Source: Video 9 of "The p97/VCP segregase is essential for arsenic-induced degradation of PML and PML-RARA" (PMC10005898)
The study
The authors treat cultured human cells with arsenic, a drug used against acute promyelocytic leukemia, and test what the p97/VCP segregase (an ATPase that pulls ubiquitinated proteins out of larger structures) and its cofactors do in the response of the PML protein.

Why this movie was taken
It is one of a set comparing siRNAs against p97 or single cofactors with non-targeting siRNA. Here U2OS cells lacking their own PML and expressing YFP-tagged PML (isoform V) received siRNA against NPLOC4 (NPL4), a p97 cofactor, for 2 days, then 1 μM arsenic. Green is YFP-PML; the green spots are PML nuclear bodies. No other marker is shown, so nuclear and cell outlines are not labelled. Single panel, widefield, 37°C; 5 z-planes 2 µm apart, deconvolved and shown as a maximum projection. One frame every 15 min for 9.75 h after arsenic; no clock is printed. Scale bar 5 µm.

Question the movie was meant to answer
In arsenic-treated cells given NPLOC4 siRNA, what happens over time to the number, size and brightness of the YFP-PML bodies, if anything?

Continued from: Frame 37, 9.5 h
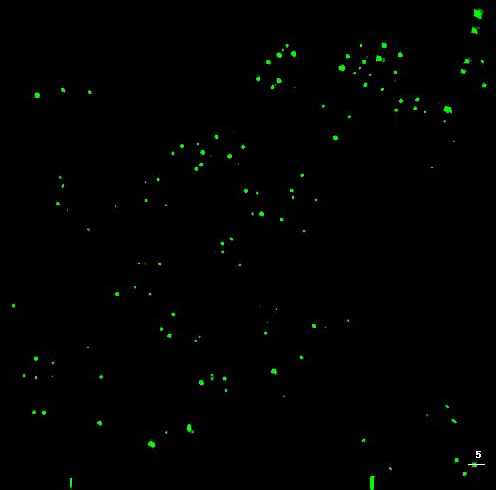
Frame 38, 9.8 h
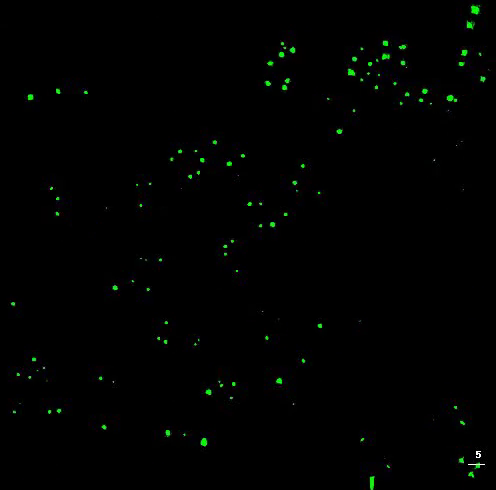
PML bodies end the series reduced, not intact: about 55% have gone since arsenic began, with about 45% of their total area and signal, while many large ones persist. The crowded nucleus right of centre turns and keeps most of its stock, and the large round body beside it survives, whereas the crowded nucleus left of centre has lost about two thirds of its bodies.

In the curved row, the lobed body I read as a likely merger at 9.5 h is now a rounder large body with a small one touching it, so that contact was not stable fusion. The small body just below dims almost to nothing while the rest of the row persists. Partial PML extraction could explain this, but the speck below the nucleus right of the middle pair has vanished again after returning, so movement out of the imaged depth remains a serious alternative for single bodies.

In the companion movies, only about a fifth of the bodies remain at this time with non-targeting siRNA plus arsenic, and none are lost overall without arsenic. The cells given NPLOC4 siRNA therefore clear PML slowly and incompletely, which fits NPLOC4 helping p97 extract PML before degradation. One field per condition and an unmeasured knockdown keep that provisional.

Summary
PML nuclear bodies are condensates whose PML arsenic makes more adhesive and SUMO-modified. From other work, RNF4 and TOPORS add ubiquitin, p97 extracts the ubiquitinated PML and proteasomes degrade it (PMC12002637). For about the first 1.3 h, total body area barely changed and bodies mainly rearranged as nuclei moved and turned. A slow, nearly steady decline followed: body number was about 85% of the start at 2.4 h, 70% at 5.0 h, 60% at 6.1 h and 45% at 9.8 h, and total area and signal ended at about 55%. Alongside this, between 2.9 and 3.7 h, some neighbours touched, became lobed and rounded up, as cohesive, partly fluid condensates would, while other contacts came apart. Some specks that faded later returned, so single small bodies are poor evidence.

The loss is not only cells leaving view. The crowded nucleus left of centre stayed in the field and went from about thirty bodies to about ten, with about 60% of its body area lost.

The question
With NPLOC4 siRNA, visible YFP-PML bodies decline gradually and incompletely. The smallest fall by about two thirds and the largest by about a quarter; the typical survivor is about the same size as at the start, a few having grown by likely coalescence. This matches other work on these cells, where arsenic lowers body number and PML signal but not average body size (PMC12002637). Saturation hides brightness changes in the largest bodies.

The companion movies give the comparison. At 9.8 h about a fifth of bodies and of their area remain with non-targeting siRNA plus arsenic, about 45% and 55% here, about 50% and 65% with UFD1 siRNA, and about 60% and 80% with p97 siRNA; untreated non-targeting cells lose none, so bleaching is not the main cause. UBXN6 siRNA does not slow loss. Clearance is therefore slowed but not blocked, as expected if NPLOC4, with UFD1, helps p97 extract PML. Residual NPLOC4 could support the remaining loss. Each condition is one field with cells crossing its edges, and knockdown is not shown, so replicate fields are needed.

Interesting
1. Contact leads only sometimes to lasting fusion: the lower-left lobed body rounded by 3.7 h, while other pairs separated. Bodies may differ in fluidity, shell or SUMO state. I am moderately sure, given projection overlap. Fast 3D imaging with FRAP, with and without arsenic, would test it.

2. Decline differs between nuclei: the left crowded nucleus lost about two thirds of its bodies, its right-hand counterpart about a third. Knockdown, PML dose or cell cycle could differ. I am fairly sure of the unequal counts, unsure of the cause. Tracking in 3D, then staining the same cells for NPLOC4 and a cell-cycle marker, would test it.

3. The nucleoplasm stays dark while bodies are lost, and equally so in the non-targeting movie where loss is far greater. Extracted PML may be degraded quickly, or it may stay below the display's dark cut-off. Confidence is low. Unsaturated intensity measurements with a proteasome inhibitor would separate release from degradation.

